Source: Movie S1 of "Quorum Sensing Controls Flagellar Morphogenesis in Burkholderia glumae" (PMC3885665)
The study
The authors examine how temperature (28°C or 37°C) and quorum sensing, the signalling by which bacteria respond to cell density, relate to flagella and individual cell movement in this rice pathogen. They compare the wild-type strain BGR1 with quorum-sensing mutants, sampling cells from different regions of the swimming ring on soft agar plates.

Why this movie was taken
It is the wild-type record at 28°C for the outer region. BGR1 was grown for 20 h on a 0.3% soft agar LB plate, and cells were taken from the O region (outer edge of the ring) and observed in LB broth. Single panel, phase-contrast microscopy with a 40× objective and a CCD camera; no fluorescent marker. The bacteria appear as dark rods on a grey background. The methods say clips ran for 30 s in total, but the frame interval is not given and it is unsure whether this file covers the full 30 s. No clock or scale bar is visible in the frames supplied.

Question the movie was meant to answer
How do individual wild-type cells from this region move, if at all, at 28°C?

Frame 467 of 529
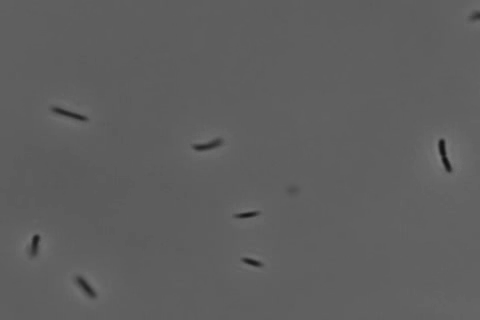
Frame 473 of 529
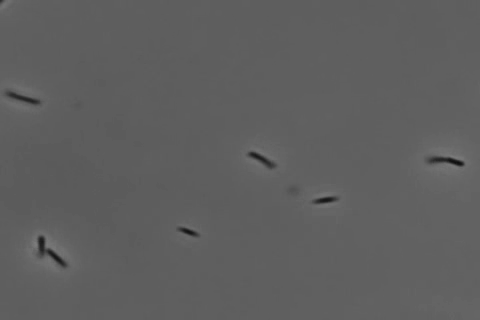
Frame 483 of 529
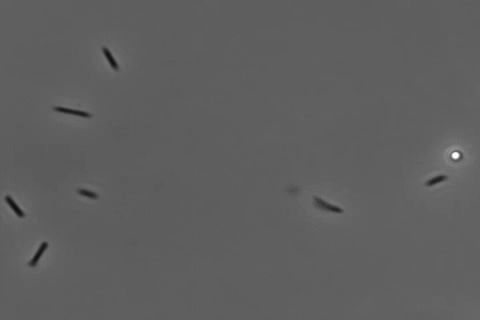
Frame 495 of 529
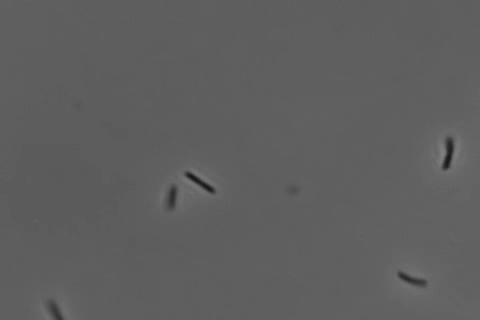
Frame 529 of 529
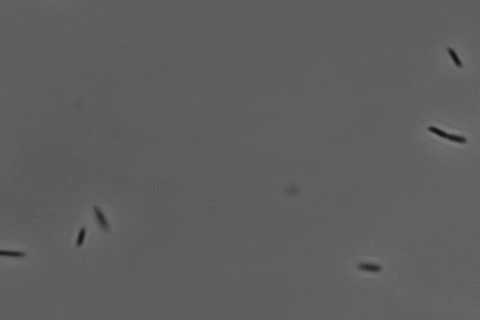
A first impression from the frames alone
A probably dividing cell swims in, stalls, then swings with its two halves at changing angles. Seen: the rod swims in, shows a midcell gap by 442, slows after 450, then stays almost in place. Its halves look angled at 467, 473 and 529 and nearly straight at some frames between. It stands end-on as one compact spot at 483 and has not separated by 529. Inference: a late constriction may act as a hinge, or flagella on two future daughters may compete so that the pair turns rather than travels. A rigid kink seen while rolling, or two cells joined end to end, remain possible. The compact spot at 483 fits aligned halves better than a fixed kink but does not decide it. This is one cell, so a link between constriction and stalling is unproven.

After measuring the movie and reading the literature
A pinched swimming bacterium stops, turns and kinks
One long rod-shaped bacterium with a waist at its middle swims in nearly straight, stops, and turns on the spot looking bent by up to about 20 degrees, but a fixed kink seen from changing sides explains this at least as well as a joint at the waist, and the waist does not explain the stopping.

What could not be shown comes first. Whether the waist itself bends is undecided, and the count test I could run does not support a waist-specific effect. What makes the cell stop is untested, because flagella are invisible.

The sight is real in one cell. A long rod can be followed from frame 425 to 529. Its waist is the deepest of 47 measured tracks (dip 0.26, next 0.18), sits at midcell and is there from the start. It swims at 6.1 px/frame until 449, then slows to 1.6 px/frame and turns in three dimensions, tipping end-on at 481-485. After correcting a probable 12% vertical squeeze of the pixels, the bend near full length is 4.3 deg rms in the run and 12.1 in the stall, at most 19.5. Late division is a fair inference; two cells joined end to end look the same here.

A joint or a fixed kink? The stall alone resembles a fixed 16-18 deg kink rolling at random. Waisted cells in the aflagellate sample, Movie S6, hold their shape, which rules out a loose hinge there. The nearly straight run favours a stiff joint that yields, and an S4 cell looks straight, bent, then straight (5.7, 24.0, 5.7 deg). But those windows were hand-picked; a fixed speed rule gives no contrast in that cell (15.7 fast, 16.2 slow, with only 3 slow frames). Of 14 tracks with enough fast and slow frames, 4 are at least twice as bent when slow, and 3 of those 4 have only shallow dips. One track is the reverse. Two other waisted cells bend while running. I put the rigid kink at about 50% and the joint at about 35%.

The stall does not need the waist. In this movie 9 of 25 long tracks have a stalled span, and the other 8 have dips of at most 0.05. This cell ran while waisted. Waisted Salmonella doublets swim as fast as single cells, and straighter (PMC9325389). Trapping near a surface or ordinary pausing remains possible.

The paper calls the wild type directional swimmers. Figures 5 and 7 show selected two-second paths, Figure 4 single cells by electron microscopy, and Figure 1 flagella counts. In the passages searched and figures opened, none reports this behaviour. Waisted swimmers are known. What is left as new is one cell, bent more when stalled than when running, with the cause undecided.

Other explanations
1. Stiff joint at the waist that yields when the cell turns (about 35%). FOR: run/stall contrast in this cell (fast rms 5.5, slow 12.3); in S4, hand-picked windows go 5.7 (run), 24.0 (turning), 5.7 deg (run). AGAINST: 14 tracks in five movies had >=6 fast and >=6 slow full-length frames; 4 of 14 were at least twofold more bent when slow, but 3 of those 4 have shallow dips (0.09-0.11), so the contrast is not special to waists; one track is reversed (12.4 fast, 2.2 slow). Only 1 of the 14, this cell, has dip >=0.15. By the same speed rule the S4 cell shows no contrast (15.7 fast, 16.2 slow, only 3 slow frames). Two other waisted cells bend while running (main k31 7.5, S3 k38 8.1 deg rms). Bend-speed correlations are weak: -0.25 (shift fraction 0.16) and -0.50 (0.15); control k84, without a clear waist, gives -0.28 (0.00).
2. Two cells joined end to end rather than one dividing cell: cannot be told apart here (15%, overlapping either reading above).
3. Waist or opposed daughter flagella cause the stall (about 5%). AGAINST: 9 of 25 long tracks have a stalled span; the other 8 have dips 0.00-0.05; this cell ran while waisted; dip-speed r is -0.19 across 47 tracks. S2 gives -0.68 but its deep dips are mostly overlaps, and S6 (-0.73) is non-motile.
4. Surface trapping or loose flagellar tethering causes the stall: plausible, untested; no fixed pole.
5. Artefact: aspect corrected; S3 holds repeated-frame pairs, so its cell has about 12 poses.

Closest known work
Nearest: PMC9325389 (passages read), motile Salmonella 'doublets', waist-bearing cells anticipating division. Same: waisted cells swim. Differs: doublets were as fast as singlets, slightly likelier to be motile, and straighter, against a waist-stall link; the passages read report no bending at the waist. Left as new here: one B. glumae cell whose apparent bend is larger in a stall than in its run, of undecided cause.
PMC5435708 (passages read): cephalexin-elongated E. coli turn through smaller angles and tumble longer; covers length, not a joint.
PMC7332011 and PMC5711944 (abstract openings only): opposed flagella in Campylobacter; push/pull/wrap swimming in Pseudomonas putida.
No direct match for waist bending in swimmers in checks, which search only titles and abstracts of open papers.

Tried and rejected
Absolute-contrast segmentation merged halo with body; replaced by dark-only tracking. The requested one-rigid-body fit for every frame was not run: with three rotations per frame it is underdetermined, so only bend amplitude over time was compared. My first version treated the S4 cell as a replicate; the fixed speed rule does not support that. S4 windows were chosen after seeing the trace. Fixed-pole tethering not supported. S2 dips near one crowded site are probably overlaps. S4 k18 (dip 0.42, 8 slow frames) was not inspected by eye and not counted as a repeat. The stall survey crashed in S4, so no S4 stall count. Movies S5, S7 and S9-S12 not opened.

